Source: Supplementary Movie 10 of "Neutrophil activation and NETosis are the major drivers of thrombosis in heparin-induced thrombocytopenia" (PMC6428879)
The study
The authors examine how human neutrophils and platelets respond to antibodies from patients with heparin-induced thrombocytopenia (HIT), which recognise complexes of heparin and platelet factor 4 (PF4). They use patient blood, purified cells, flow chambers and mice.

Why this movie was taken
It belongs to live confocal imaging of purified human neutrophils under static conditions (no flow) at 37 °C. The label in the frames reads "Neutrophils + Platelets + Normal IgG": neutrophils with platelets (about 20 platelets per neutrophil in the paper's mixing assays) and IgG from healthy donors; the text indicates that PF4 and heparin were also present. Blue is Hoechst 33342 (total DNA, nuclei); green is Sytox Green, the paper's stain for extracellular DNA, which is excluded by intact cell membranes. Small red signals may be CellTracker-labelled platelets, but this is not stated for this movie. Single panel. Such recordings ran for about 5 h or more; the exact times, frame interval and scale of this movie are not given.

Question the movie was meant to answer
What happens to neutrophil DNA over time when neutrophils and platelets are incubated with normal IgG?

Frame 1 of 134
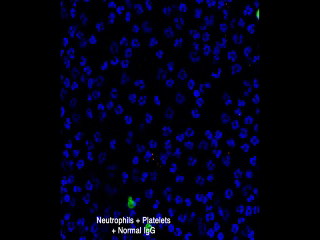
Purified human neutrophils lie here with platelets and healthy-donor IgG, and the question is whether their DNA stays packed inside the cell. A resting neutrophil keeps its chromatin condensed in a few linked lobes behind an intact plasma membrane. When strongly stimulated it can release a neutrophil extracellular trap (NET): histones are modified, the lobes merge and swell, the nuclear envelope and plasma membrane give way, and DNA spills out. In HIT, patient IgG binds PF4–heparin and the resulting immune complexes cross-link FcγRIIA, the Fc receptor carried by both neutrophils and platelets. Normal IgG should lack that specificity, so this is the control for NET release caused by platelets, handling or long culture alone.

Hoechst shows about 150 compact, lobed or ring-like nuclei, as in mature neutrophils. However, the same nuclei in the same places appear in the paper's patient-IgG movie (Supplementary Movie 9), while the Sytox bodies and red specks differ. The nuclei may therefore not belong to the cells Sytox reports here, and overlap between the two cannot show which cells are intact. Sytox alone marks about three permeable bodies without strands, probably cells damaged during purification, since antibody-driven NET release would usually take longer. The few tiny specks may be labelled platelets, but they are far fewer than 20 per neutrophil, so platelet contacts cannot be judged.

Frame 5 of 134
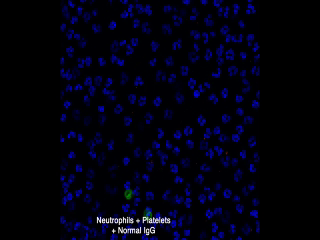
The already permeable cells shift but release no DNA. Two Sytox-positive bodies have each moved roughly one to one and a half nuclear widths, in much the same direction. Dead cells cannot crawl, so live neighbours or fluid probably moved them. Both stay compact, and no new permeable cell appears, so early membrane failure remains rare with platelets and normal IgG. The third body, at the edge, has faded almost to nothing and probably left the field or focal plane.

The two bodies look dimmer and more ring-like. Hoechst drops by about a fifth in the same step, so part of the dimming affects the whole image, and loosening DNA need not be invoked.

The nuclei rearrange strongly: only about a quarter now have a nucleus at their old position, against one in twenty expected by chance. That uneven pattern fits crawling at 37 °C, which needs no NET programme. But this nuclear layout is again the one in the patient-IgG movie, so the crawling cannot be assigned to cells in normal IgG. The change comes in one step, so it gives no speed.

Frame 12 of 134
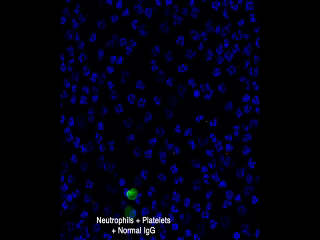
Changes in exposed DNA are confined to the two cells that were already permeable. One has become about a third wider and has regained its Sytox brightness, so its earlier dimming was not lasting DNA loss. Its chromatin may be loosening as the dead cell swells, although a change of focus could contribute. The other is now pale and two-lobed, and has moved roughly two cell widths to lie just below its neighbour. Live neutrophils, which Sytox does not show, may be pushing it, but drift is also possible. Both bodies stay rounded, without strands.

No new Sytox-positive body appears, so platelets plus normal IgG have not started a wave of membrane failure.

The Hoechst-stained nuclei rearrange again while staying small and lobed or ring-shaped. They remain the same nuclei as in the patient-IgG movie, so the compact nucleus lying against the pale body cannot be read as a live neutrophil touching or engulfing it.

The red specks change position between pictures, and none can be followed securely enough to show attachment.

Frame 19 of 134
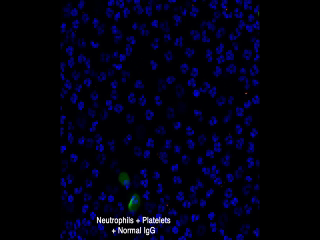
The two dead cells keep moving and losing their compact form, while no wave of new permeable cells follows. The pale Sytox-positive body first moves from below the brighter one to its side. In the next step the brighter, notched body is replaced by smoother signal: one oval body above and one elongated body below, the latter bright along one edge. Which is which is uncertain after this jump. Displacements of this size in different directions suggest jostling by crawling neutrophils rather than uniform drift, but Sytox does not show those cells.

A compact nucleus seems to lie over or against each body. Because the nuclei coincide with those of the patient-IgG movie, that overlap does not support engulfment.

Neither body casts strands. A Sytox-positive sliver is back at the edge, at the place where the third permeable body lay at the start, so it is probably that same cell returning partly to view rather than a new death. The possible platelets appear and vanish between positions, so stable attachment is not shown.

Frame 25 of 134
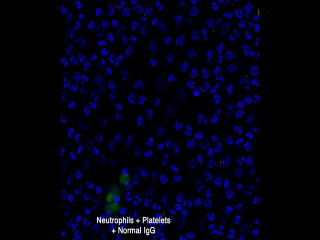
Membrane failure stays confined to one small cluster, but that cluster now includes at least one more Sytox-positive body. The elongated dead cell is first replaced by two broad bodies in contact, one with a brighter rim, then by a bright two-part piece, a diffuse haze and a rounded body beneath. Together they cover more area than before, so simple splitting is unlikely. A neighbouring neutrophil may have become permeable, or a dead cell may have come into focus, while the original's chromatin loosened and perhaps broke up.

The paler body briefly stands alone, smooth and round without lobes, then looks smaller. Nuclei appear over its ends, but they belong to a layout shared with the patient-IgG movie and cannot show a cell passing across it.

The sliver at the field edge persists, which fits a permeable cell lying mostly outside the view. No strands extend from any body and no other site becomes Sytox-positive, so isolated death still explains this better than IgG-driven NET release.

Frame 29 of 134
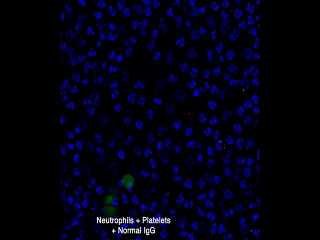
The already permeable cells keep decondensing without releasing strands. The upper Sytox-positive body is now larger, evenly stained and sharply rounded. This suggests that its chromatin has lost its lobes and spread to fill the dead cell while something, perhaps remnant membrane or cytoskeleton, still confines it; better focus may add to the apparent growth.

Below it, a thin dark gap now separates the two other bodies, and the haze beside them has faded. The gap favours two dead cells over one breaking up, though a fragmented cell could still look like this.

The sliver at the field edge is almost gone, so it has probably shifted out of view. No new permeable site appears, so normal IgG with platelets still drives no spreading release of DNA.

Among the Hoechst-stained nuclei some stay in place while others rearrange, consistent with uneven crawling, but these are the nuclei of the patient-IgG movie too and say nothing certain about the cells here.

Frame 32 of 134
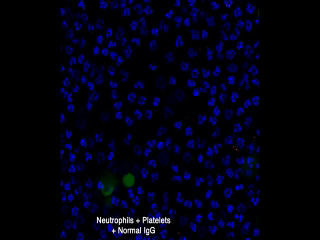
Permeable DNA now appears at a second site, away from the original cluster. A faint Sytox haze, several nuclei wide and without a sharp border, lies near one side of the field, so membrane failure is no longer confined to one cluster. The haze could be loosened DNA from a newly dead cell or a dead cell drifting in above the focal plane. The lobed nuclei that seem to lie within it cannot settle which, because the nuclear layout is the same as in the patient-IgG movie.

In the old cluster, the round body keeps its size and even staining, which suggests that its swelling has paused. Its neighbours now show a bright crescent, a broad haze and a faint remnant, and their Sytox signal covers about twice the earlier area. Spreading chromatin would explain this, though tilt or defocus could contribute.

Exposed DNA still covers under 2% of the field, so it remains rare with normal IgG.

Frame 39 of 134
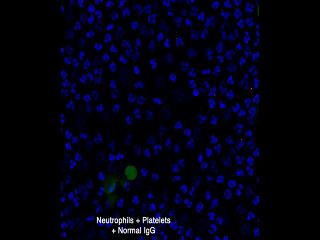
The exposed DNA in the old cluster is losing its rounded outline. The lower Sytox-positive haze now has an irregular border and a short arm reaching toward the round body, with a dark notch beneath it. Loosened DNA that is no longer well confined could be tugged or pushed aside by crawling neutrophils, though it remains local and far from an extended NET. The round body beside it is slightly larger and still smooth, so its swelling has probably not stopped as I suggested.

The haze at the second site has gone within one step, favouring a drifting dead cell or thinly spread DNA over a newly dying resident. The sliver at the field edge is visible again, probably the same permeable cell lying mostly out of view.

Elsewhere, a dim lobed nucleus gives way stepwise, in one place, to a wide, rounded, faint Hoechst patch. That looks like lobes merging, an early NET step, but the same patch forms at the same site in the patient-IgG movie, so it cannot be credited to normal IgG or called Sytox-negative here.

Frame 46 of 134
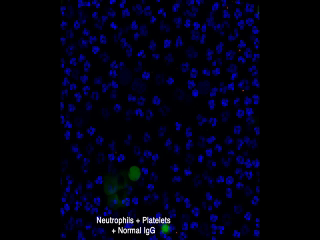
Exposed DNA in the old cluster spreads into a thinner haze with dark, cell-sized gaps, as expected if intact neutrophils, unseen by Sytox, push the loose DNA aside. The round body next to it stays smooth and confined, so two dead cells in the same place have handled their DNA differently.

Separately, a compact, bright Sytox-positive cell appears at the lower edge and shifts inward, probably an already dead cell carried in. Even so, permeable cells remain few with platelets and normal IgG.

Some nuclei lose their lobes: the broad, faint Hoechst patch from the last note keeps its place, a lobed nucleus just below it becomes a wider, dimmer, mottled patch, and a third appears across the field. Fixed position and smooth outlines favour chromatin decondensation over a flicker of focus. But all three patches also form at the same sites in the patient-IgG movie, whose nuclei these appear to be. They therefore do not show spontaneous activation under normal IgG, nor membranes holding around swollen chromatin.

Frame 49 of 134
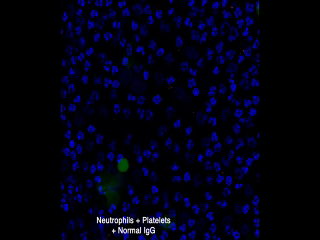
The exposed DNA is behaving like soft, loosely held material that can be reshaped, and it still does not form an extended NET. The round Sytox-positive body moves by about its own diameter, and the haze beside it shifts the same way by less, which could mean strands link them or that crawling cells push both. The cell-sized gaps in the haze have closed and a narrow cleft now divides it, as expected if passing neutrophils made the gaps.

The compact permeable cell near the lower edge has become a faint haze, from loosening DNA or loss of focus. A weak Sytox smear also appears at a new site.

The paired broad Hoechst patches persist and widen, while the patch across the field almost vanishes. In the patient-IgG movie the same patch vanishes and Sytox signal appears in its place; here none does. This suggests that the nuclei belong with the patient-IgG Sytox signal, so the lack of Sytox over the patches here is not evidence of intact membranes. Neither can the nucleus beside the round body tell us what moved it.

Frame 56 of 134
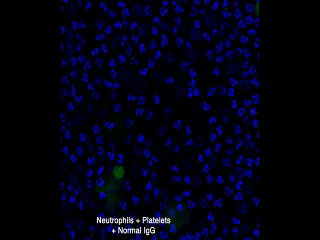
A permeable cell near the lower edge has probably let its DNA expand into a cloud, the most NET-like release so far. Its faint haze is replaced in one step by a broad, rounded Sytox patch about three nuclei wide, which then persists. This favours loosening chromatin over the loss of focus I considered earlier, although a cloud drifting into focus remains possible. The nuclei that appear over it are no guide to its source, because the same nuclei occur in the patient-IgG movie.

In the old cluster, the round body moves back by about its own radius or more, and the adjacent haze thins slightly, consistent with dispersing DNA or bleaching. The weak smear fades away, and a second, very faint haze appears at another site. Such short-lived patches fit thin DNA or debris moving through the plane, so release remains sporadic with normal IgG.

Another dim lobed nucleus becomes a smooth, wide Hoechst patch and the earlier pair grows fainter, but these changes too are shared with the patient-IgG movie and cannot be assigned to this culture.

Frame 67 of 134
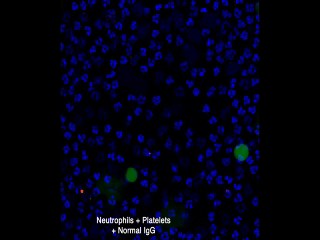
One more neutrophil has lost its membrane barrier, or a dead cell has drifted in, far across the field from the old cluster. A small Sytox-positive body appears, then becomes larger, brighter and rounder as it shifts by nearly two nuclear widths. That fits chromatin swelling inside a newly permeable cell, though a rise into focus could contribute. It sheds no strands. The Hoechst spots over it belong to the nuclear layout shared with the patient-IgG movie and need not be its own DNA or its neighbours.

The older round body drifts away from its cluster and stays smooth, sharp and slightly brighter, so its DNA is still confined. Because it has not dimmed, bleaching is now a weaker explanation for the fading of the adjacent haze and the lower cloud; dispersal or focus is likelier.

More broad Hoechst patches are visible, but the patient-IgG movie shows the same ones, so they do not reveal slow decondensation under normal IgG. Possible platelets are sparse. Exposed DNA remains limited to a few sites.

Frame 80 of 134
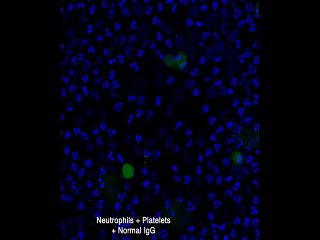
Two more permeable bodies appear side by side, far from the old cluster. They arrive abruptly at the end of the interval, each with a darker centre and brighter rim in Sytox, as expected of cells whose DNA is only beginning to loosen. They could be two neutrophils that have just lost their membranes, or dead cells drifting in together. The broad Hoechst patches nearby cannot decide this, because the same patches are present in the patient-IgG movie.

The newest permeable body shrinks, enlarges and shrinks again, so my reading of steady chromatin swelling was wrong; focus or tumbling fits better. The haze now beside it could be escaping DNA or another dead cell.

The old round body has stopped moving and stays smooth and confined while the haze it left behind loses over a third of its signal, so DNA in the two places is held very differently. Exposed DNA now covers about 3% of the field, a slight rise without a wave. Hoechst patches roughly double over these pictures, as they do in the patient-IgG movie.

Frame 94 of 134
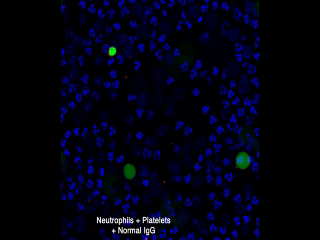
Two neutrophils whose membranes had failed now seem to lose hold of their DNA. In the pair of permeable bodies, one opens into a Sytox haze trailing away from its neighbour, while the other widens and pales; the first is nearly gone by the end and the second keeps only a faint, borderless haze. That order, with neighbouring round bodies staying sharp, fits decondensed chromatin escaping and thinning, a local NET-like release, though drift out of focus could add to the fading.

Elsewhere a different kind of death is likely. A compact body stays in place, brightens steeply with Sytox and widens by about a third, as expected when dye enters condensed chromatin after membrane failure, perhaps late apoptosis, and the chromatin begins to loosen. Red specks gather at its lower margin, possibly platelets. Another body shows briefly at the field edge, then fades. The far body still fluctuates in size, and the old round one stays confined.

Several broad Hoechst patches dissolve into a dim common cloud with no Sytox here. In the patient-IgG movie the same patches dissolve and Sytox appears in their place, so they probably belong to that recording.

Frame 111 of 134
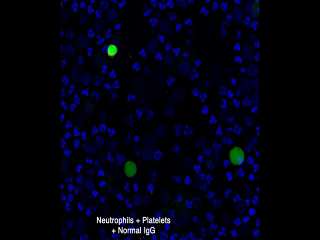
A permeable cell beside the compact dead one appears to release its DNA within a few pictures. It first shows as a small, ring-like Sytox body, then as a lobed cloud of about twice the area, then fades almost completely. That order suggests loosened chromatin spreading and thinning, a local NET-like release, although debris moving through the plane could look similar.

The compact, bright dead cell stays in place and is now about a quarter wider, so its chromatin is probably still loosening, though strong Sytox glare could add width. Red specks remain against its lower margin, possibly bound platelets. The haze left by the earlier pair thins to almost nothing, and so does the oldest haze, while the round body beside it is unchanged. The far body has become steadier in size.

Some lobed nuclei broaden in place, then dim into smooth patches and disperse. As before, the patient-IgG movie shows the same nuclei doing so, followed there by Sytox, so this is not decondensation behind intact membranes under normal IgG. Sytox alone still shows no NET wave.

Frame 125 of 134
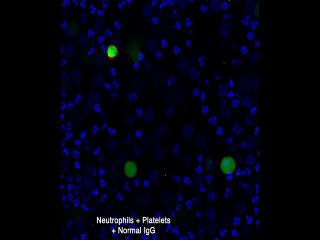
Faint DNA appears at several new sites, and two cells seem to become permeable slowly. Three Sytox hazes arrive together in one step; two nearly vanish in the next, suggesting thin DNA or drifting debris, while the one beside the compact dead cell first brightens. In contrast, a pale rounded body near the field edge and a small spot beside the far body each stay in place and brighten gradually, as expected when a membrane leaks slowly or a dead cell settles into focus.

The far permeable body moves by up to two nuclear widths in total and stays rounded, so its DNA remains confined. The nuclei it seems to slide over share their layout with the patient-IgG movie, so they cannot show a neutrophil crawling across it, as my last comments on this body assumed. Red specks remain against the compact dead cell, supporting attachment.

A lobed nucleus near the middle becomes a broad, smooth Hoechst patch and stays so in one spot, which does fit chromatin decondensation, but it does the same in the patient-IgG movie. With normal IgG, Sytox shows sporadic exposure rather than a wave.

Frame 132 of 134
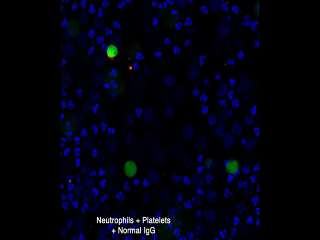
Exposed DNA rises a little at the end, but the culture still does not enter a NET wave. Four faint Sytox hazes appear together in the last step at separate sites, one below the compact dead cell. They have no sharp border, so they are probably loosened DNA or dead cells drifting above the plane, and it cannot be told which cells they came from. In all, Sytox covers about 3% of the field, whereas it covers about 16% at this stage of the patient-IgG movie, though the two may not be displayed at the same gain.

The far permeable body moves and abruptly looks smaller, with a ragged edge. Its DNA may be losing confinement, though its earlier size changes make tumbling or focus just as likely. The old round body is unchanged, while the slowly brightening spot and edge body brighten further.

A bright red particle, probably a platelet or small clump, lies near the compact dead cell. The nucleus next to it is shared with the patient-IgG movie, so any effect of contact cannot be judged. The same holds for the nuclei that smooth out or vanish in this interval.

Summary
Resting neutrophils keep their DNA condensed in lobes behind an intact membrane. In NET release, the lobes merge and the chromatin swells until it fills the cell, then the membrane ruptures and DNA spreads (PMC6138659). This movie must be read as two separate records. Its Hoechst nuclei match those of the patient-IgG movie (Supplementary Movie 9) one for one in nearly every picture, while Sytox and red signals differ. Only the latter can be taken to report normal IgG.

Sytox marks about three bodies at frame 1, probably damaged in handling. One becomes a smooth, round body by frame 29, and DNA from its neighbours forms a local haze by frame 46. A cloud forms near the lower edge by frame 53. A permeable pair at frame 80 spreads and fades by frame 94, and another body does so at frames 101–111. Short-lived hazes become more frequent from frame 121. Sytox covers 0.3% of the field at frame 1, about 3% at 80, 2% at 111 and 3% at 132. The Hoechst nuclei rearrange less with each step and many broaden, but the same changes occur in the patient-IgG movie. The file holds 39 different pictures, each repeated for three or four frames, and no real times are given.

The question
With platelets and normal IgG, Sytox shows little exposed DNA: scattered releases, a few confined dead cells, no extended strands and no wave. The patient-IgG movie reaches about 16% of the field, roughly five times more, although display gain may differ. In the movie of neutrophils with normal IgG but no platelets, Sytox stays below 1%, in a sparser field.

The movie answers the question only partly. Low Sytox supports rare release, but whether the neutrophil nuclei here stayed lobed cannot be judged, because the nuclei shown may not be theirs. Broad nuclei without Sytox are therefore not evidence of decondensation behind intact membranes in normal IgG.

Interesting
First, the nuclei appear to belong with the patient-IgG Sytox signal. There, all 49 broad Hoechst patches seen to dissolve were followed by Sytox at the same spot, against 8% expected by chance; here it was 1 of 55, no more than chance. So with patient IgG, smooth swelling of the nucleus does seem to precede exposure of DNA. I am very confident of the match, not of its cause; an error in combining channels is possible. The original recordings would settle it and show what normal IgG does to nuclear shape.

Second, one permeable cell keeps a smooth, round, evenly stained body from about frame 29 to 132, hardly moving after frame 67, while neighbouring DNA fades away. It does not dim, so bleaching does not explain the fading. Remnant membrane or cytoskeleton may cage loosened DNA, so permeability need not mean NET release. I am confident it persists, but not why. Actin and membrane labels, with gentle flow or DNase, would show what holds it.

Third, red specks collect on one side of a compact dead cell from about frame 91 to 132 as it widens, while the old round body carries none. If they are platelets, they may recognise particular death surfaces, such as exposed phosphatidylserine or histones. Confidence is low. CD41 and annexin V staining, with blocking antibodies, would test this.

